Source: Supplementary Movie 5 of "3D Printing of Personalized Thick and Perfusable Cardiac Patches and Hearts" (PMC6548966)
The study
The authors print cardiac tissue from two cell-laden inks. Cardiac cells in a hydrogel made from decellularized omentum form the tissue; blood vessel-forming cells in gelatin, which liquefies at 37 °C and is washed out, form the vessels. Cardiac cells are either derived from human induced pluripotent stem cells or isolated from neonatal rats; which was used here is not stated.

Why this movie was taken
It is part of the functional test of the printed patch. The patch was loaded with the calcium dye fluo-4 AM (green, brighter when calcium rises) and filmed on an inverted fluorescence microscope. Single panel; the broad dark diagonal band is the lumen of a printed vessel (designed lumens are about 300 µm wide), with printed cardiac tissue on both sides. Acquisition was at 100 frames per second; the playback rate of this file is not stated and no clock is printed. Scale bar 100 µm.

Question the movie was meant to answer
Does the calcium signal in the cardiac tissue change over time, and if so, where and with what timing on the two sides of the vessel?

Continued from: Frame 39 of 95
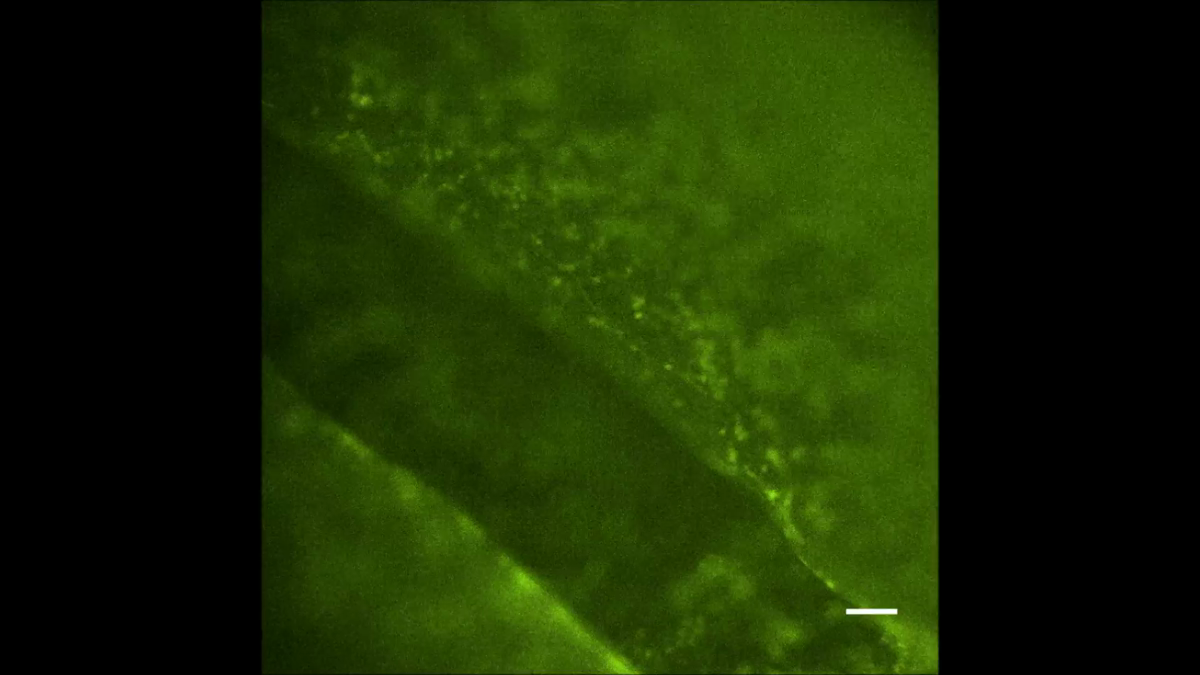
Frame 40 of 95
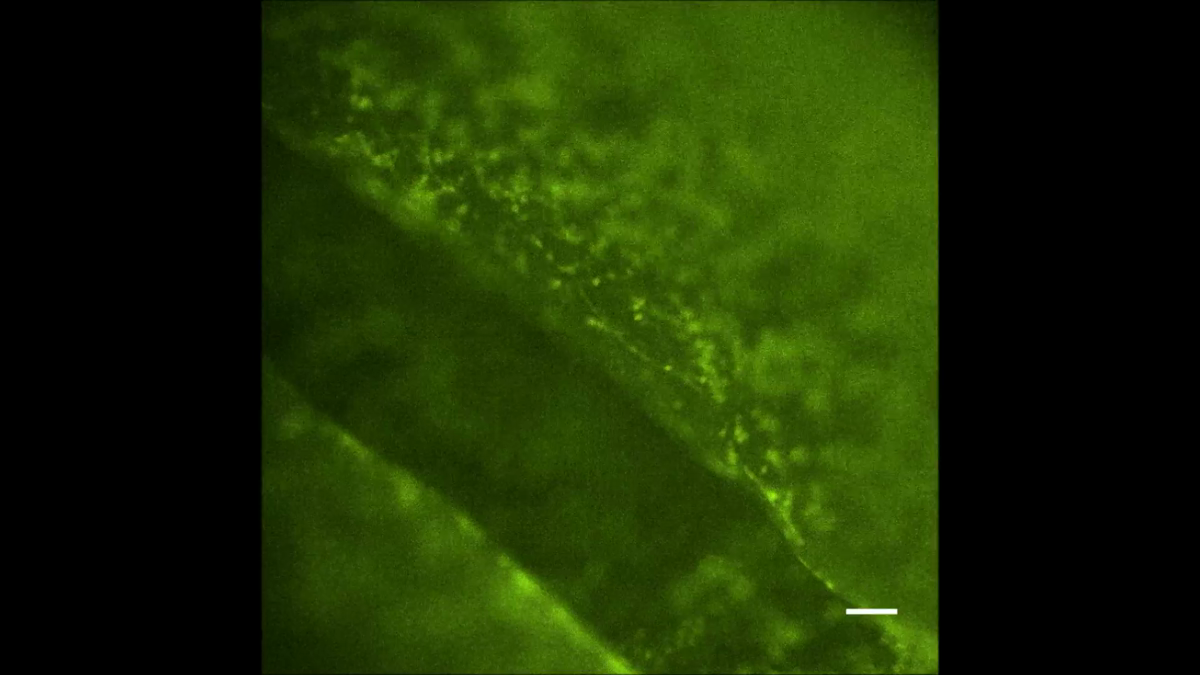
The second beat has now reached the vessel wall on the cell-rich bank. Fluo-4 jumps in the bank's upper part and in many of the small cells beside the lumen, areas that lagged one frame ago, while tissue farther back rises less. The brightest new patch lies against the wall near the upper end, where the wall first lit up in the first beat, so the activation order repeats. A fixed route through coupled cardiomyocytes probably explains this. If every frame was kept, crossing roughly 500 µm in about 10 ms means some 5 cm/s, slower than the roughly 17 cm/s of control rat cardiomyocyte–fibroblast monolayers (PMC9713696) but plausible for tissue in gel; the picture also sharpens here, so compression may have delayed part of the rise.

Dark gaps persist between the brightening wall cells, which strengthens the case that many of them join the beat. The opposite bank rises in the same frame, at its rim and in the tissue behind, though by only a few per cent, from a level that had not recovered. The blurred lumen patches remain unchanged. Cells at the upper end of the cell-rich bank move about 5 µm toward the channel, more than the rest of the field, so shortening is probably starting.

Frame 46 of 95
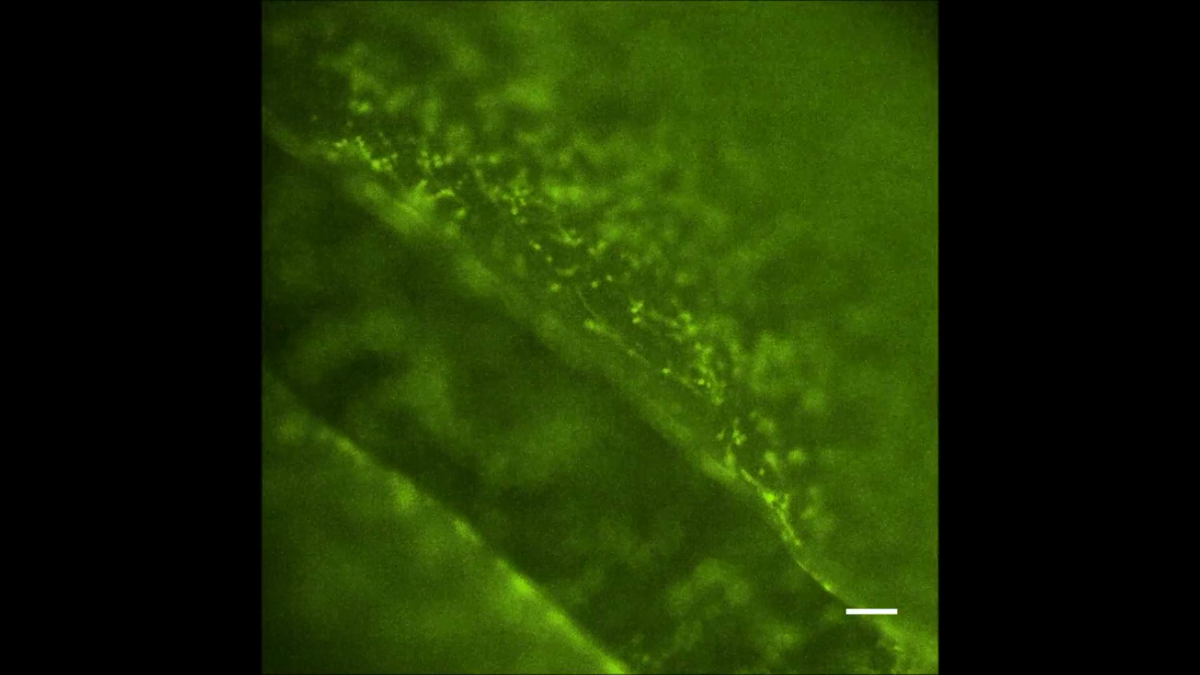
The second beat completes on both banks, and contraction follows. Fluo-4 rises along the cell-rich wall's lumen edge, and then the blurred patches across the channel jump about three frames after the wall cells lit up and climb more slowly after that. Far from the vessel, tissue on the cell-rich bank is already dimming, so clearance starts there while the patches are still rising. The jump coincides with a local image refresh, so its exact timing is insecure.

The opposite rim and the tissue behind it reach nearly the same level as in the first beat, having started early and from a raised level. Their added rise over the whole upstroke is therefore only about a quarter as large. Calcium left from the release between beats probably explains this, through partly refilled stores, incomplete recovery of release channels, or dye that was already partly bound. Because this bank is near its peak before the lumen patches brighten, the patches are unlikely to have carried excitation to it this time.

Cells beside the wall move toward the lumen and the opposite rim retreats the same way, both by roughly 5–15 µm. The repeat, again after calcium release, makes stage drift less likely as the whole explanation.

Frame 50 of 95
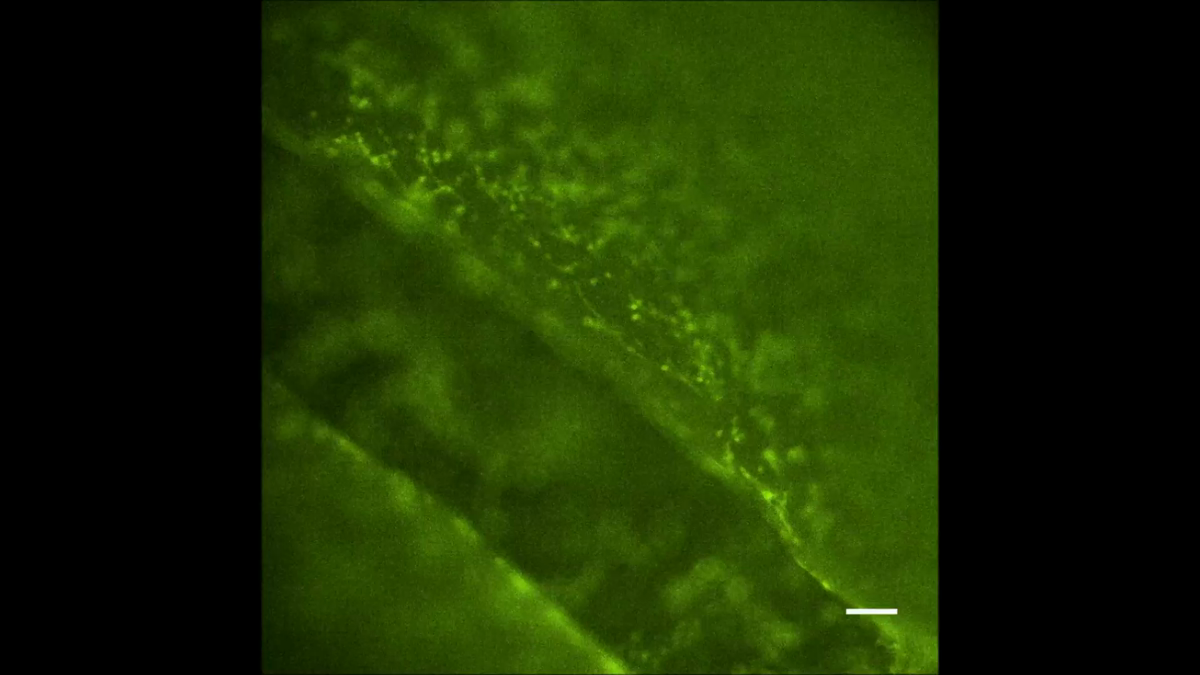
The cardiac tissue on the cell-rich bank is now well into clearing calcium from its second beat, with uptake back into the sarcoplasmic reticulum by SERCA presumably outpacing release. Fluo-4 falls over these four frames, most clearly in the tissue far from the vessel, where this beat began, and less among the cells beside the wall. The blurred patches over the lumen hold nearly steady, which argues against lamp dimming.

The opposite bank is falling as well, at its rim and in the tissue behind. It began clearing earlier, relative to the cell-rich bank, than after the first beat, as expected for muscle that also fired without its usual delay. This time the two banks recover nearly together, and only the late-firing lumen patches lag.

Cells beside the cell-rich wall slip back from the lumen by about 3–4 µm, while the opposite rim hardly recoils and the whole field slides a few micrometres along the vessel. Relaxation is therefore probably beginning on the bank that is clearing calcium, although most of the displacement remains and shortening again outlasts the calcium peak.

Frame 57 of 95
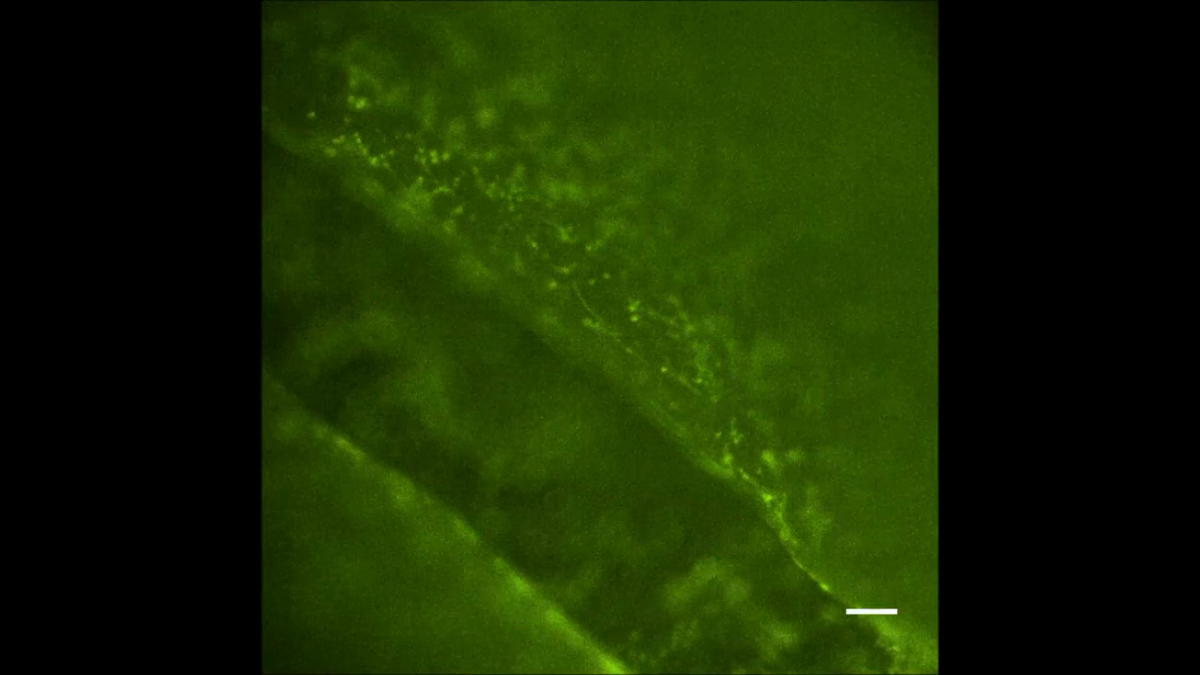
The cardiomyocytes along the vessel wall have joined those farther back in clearing calcium from the second beat, presumably through continued SERCA uptake and sodium–calcium exchange. Fluo-4 fades gradually over these seven frames, now in the wall strip and the bright patch near its upper end, where signal had lingered. This area was activated after the tissue behind it, so recovery is following roughly the same order, as in the first beat. Many small wall cells dim too, while some keep their bright spots, probably from dye load or high resting calcium.

The opposite bank loses as much signal as the cell-rich wall: the excess over rest in the tissue behind its rim roughly halves, and the rim falls steadily. It neither stalls nor rebrightens, as it had by this stage after the first beat, so that extra release is not repeated here. The blurred patches over the lumen fade too.

The wall cells and opposite rim stay within about 5 µm, without clear recoil. Relaxation still appears to trail calcium removal, and no third release has begun.

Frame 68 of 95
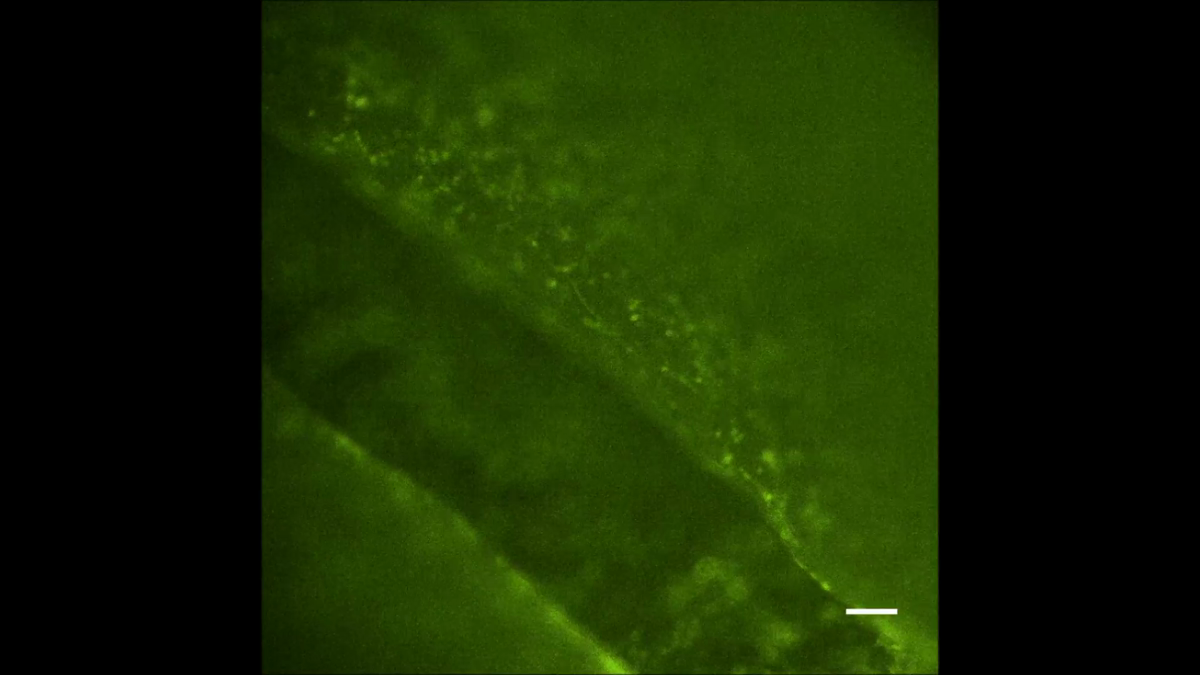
The cardiomyocytes are finishing calcium recovery from the second beat and have not fired again. Fluo-4 fades gradually along the cell-rich wall, including the late-lit patch near its upper end, and in the blurred active patches over the lumen. Tissue far from the vessel, which fired and recovered first, changes little now, so the decline is probably ending in activation order as remaining calcium is pumped back into stores or out of the cells. Many small wall cells dim and blur, while a few stay bright, again suggesting a mix of beating cells and cells with steady high signal.

The opposite bank recovers smoothly as well, the tissue behind its rim to within about 5% of its starting level and the rim to within about 13%. At the same delay after the first beat it had brightened again, so this time it has an uninterrupted rest.

Wall cells and rim drift back together by about 5 µm and then slide forward again, with no calcium release in view. Muscle outside the field or slow drift probably moves the patch, so not every shift marks a contraction here. It is now 29 frames since the second upstroke, close to the first interval of about 30; if a regular pacemaker or stimulus drives the patch, another release is due.

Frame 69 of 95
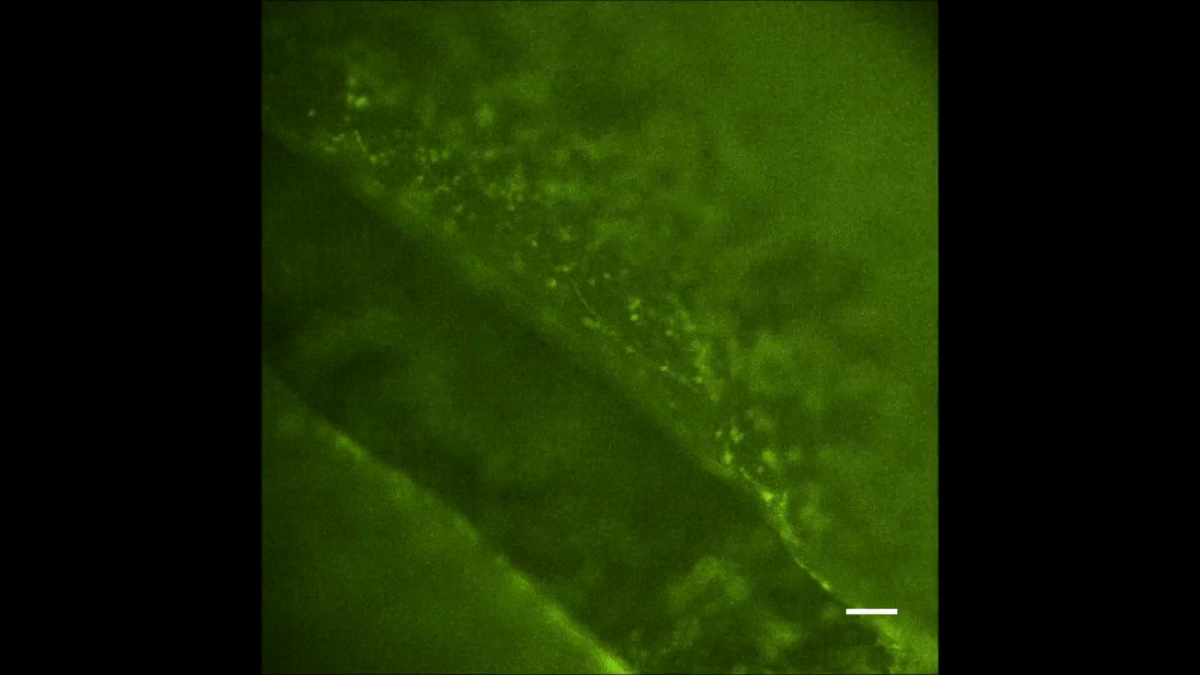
The cardiac tissue on the cell-rich bank fires a third beat, right when a regular rhythm predicted it. Within one frame fluo-4 jumps through the tissue away from the lumen and in some cells set back from the wall. The wall strip, the lumen patches and the opposite bank stay at their recovered level, and the bank's upper end hardly rises, which argues against lamp flicker. This onset pattern on the cell-rich bank matches the second beat, and the roughly 30-frame spacing repeats, so a single steady pacemaker or external pacing probably drives this bank from beyond the field. The opposite bank, already rising by this point in the second beat, is not ahead this time.

The rise is uneven: an oval region about 200 µm across, behind the wall cells, brightens in the same frame but only about half as much as the tissue around it. It could be gel with fewer cells, muscle with weaker release, or inactive material lying over active tissue. Wall cells and the opposite rim have not shifted, so calcium release again precedes visible shortening. Whether the opposite bank follows remains to be seen.

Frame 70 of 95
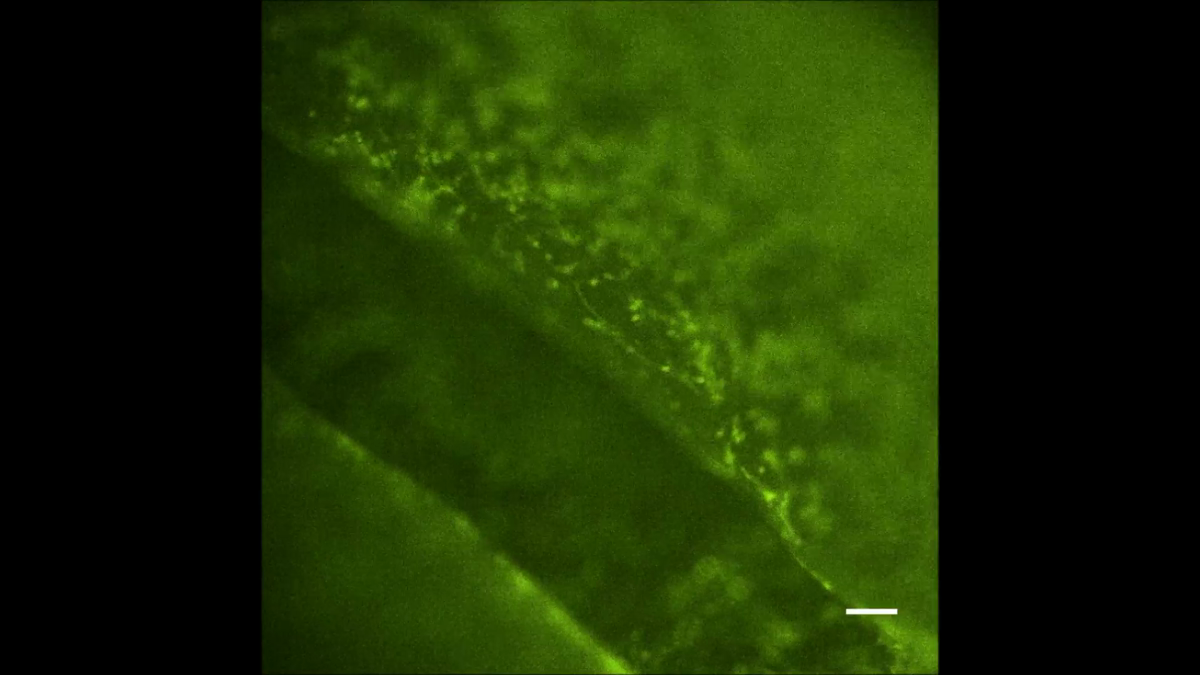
The third beat has reached the cardiac tissue at the upper end of the cell-rich bank, many small cells near the vessel, and now the opposite rim. Fluo-4 rises most in the regions of the cell-rich bank that lagged one frame ago, including the patch against the wall near the upper end, while tissue farther back gains less. The second beat followed the same order and spacing, so excitation probably takes a fixed route through coupled cardiomyocytes toward the lumen. The picture sharpens at this same step in both beats, however, so a repeated compression delay could create part of the apparent lag.

Across the channel, the rim brightens abruptly along the stretch that lit first in the first beat, by about a quarter at its brightest part, while the tissue behind it and the lumen patches barely change. The opposite bank therefore trails by about one frame and starts at its rim, as in the first beat and unlike the second. With the lumen dark between them, this rise is unlikely to be light from the other bank.

The oval region behind the wall cells remains dimmer than its surroundings, as does much of the middle wall strip. Wall cells shift by only 2–3 µm, and clear contraction is not yet visible.

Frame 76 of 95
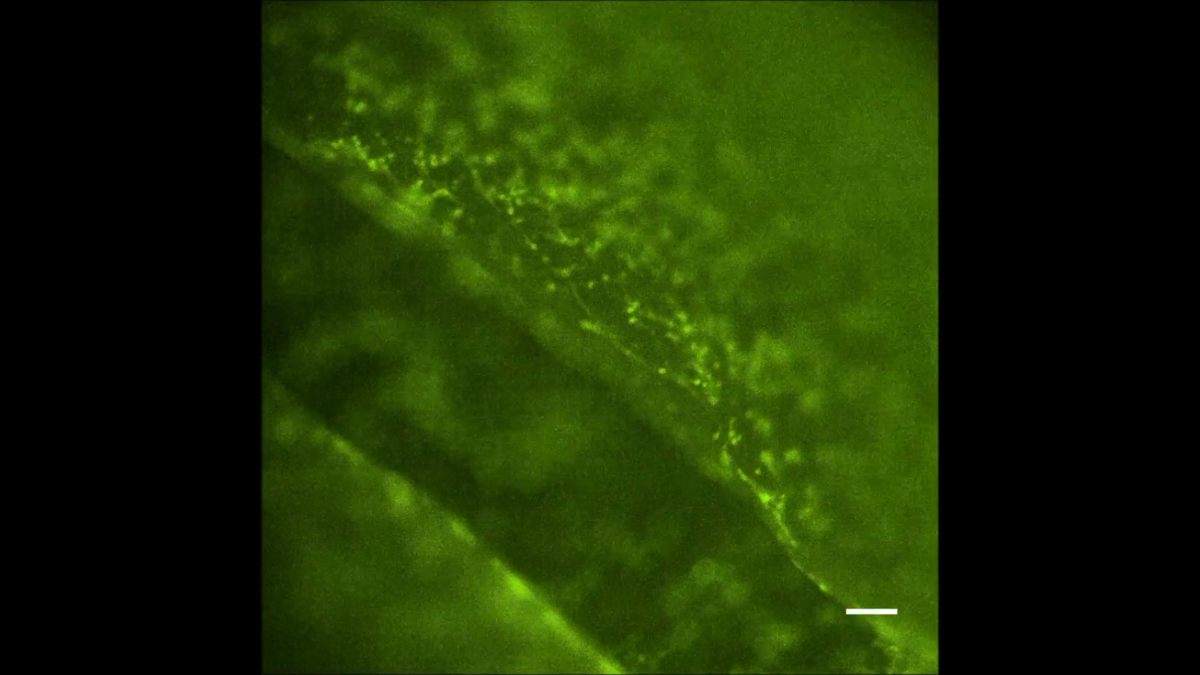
The opposite bank now fully joins the third beat. Fluo-4 spreads along its rim and reaches the tissue behind it two to four frames after the cell-rich bank began, then builds further. If every frame was kept, the rim trails by about 10 ms and the deeper tissue by 20–40 ms. The order, rim before tissue, matches the first beat and supports delayed excitation through tissue around the channel, although linked pacemakers remain possible.

The blurred patches over the lumen brighten only afterwards, about five frames after onset. They are therefore probably not the route to the opposite bank, nor the source of its signal, unless compression delayed them. The large rise here follows a full recovery. In the second beat, which came soon after this bank's extra release, the rise was small and its order differed. Incomplete recovery therefore probably explains the weaker response better than regular alternation.

Far from the vessel, calcium is already falling. Wall cells and the opposite rim again shift together by about 10 µm as contraction follows release.

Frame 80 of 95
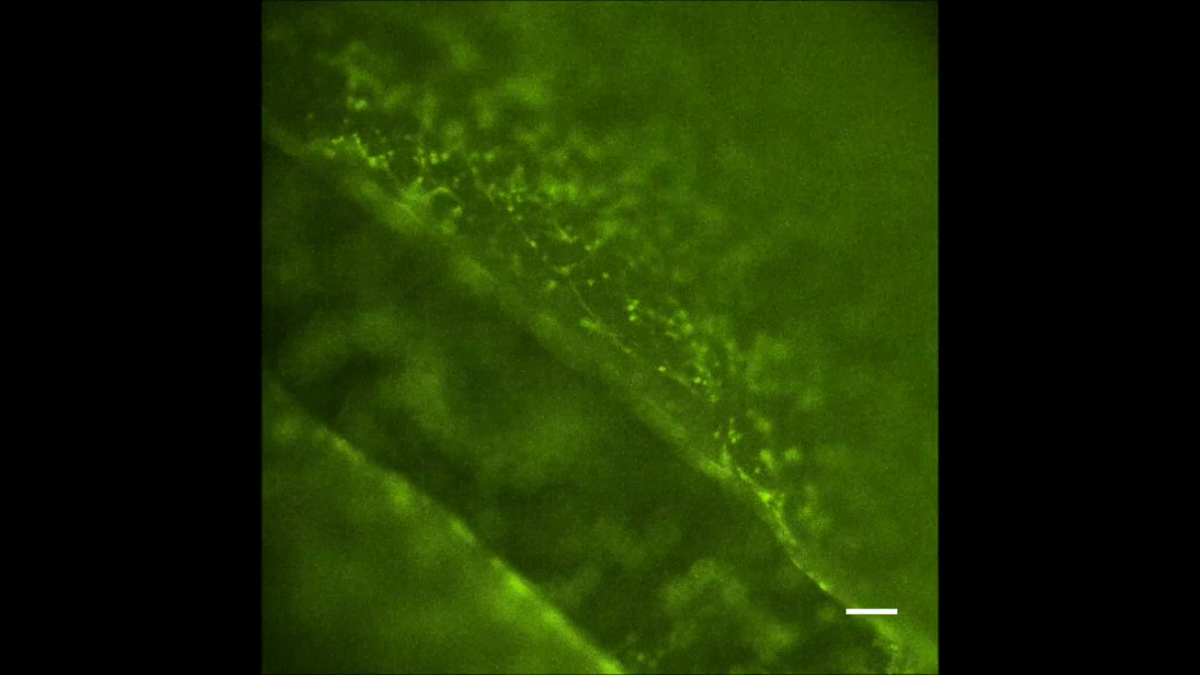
The cardiac tissue on the cell-rich bank is clearing calcium from the third beat, presumably as SERCA refills the sarcoplasmic reticulum. Fluo-4 falls frame by frame in the muscle far from the vessel, where the beat began, and less among the small wall cells. The opposite rim, the tissue behind it and the blurred lumen patches stay nearly steady, so lamp dimming is unlikely. As in the first beat, the later-firing bank holds its signal while the first one recovers. This again fits delayed excitation, although a longer transient there would look similar.

The middle and lower wall strip, dim early in this beat, now stands out as a brighter edge along the lumen. These cells may have fired late, or contraction may have carried the edge into focus.

Wall cells and the opposite rim stay within about 5 µm, with no sustained recoil, so shortening again appears to outlast early calcium removal.

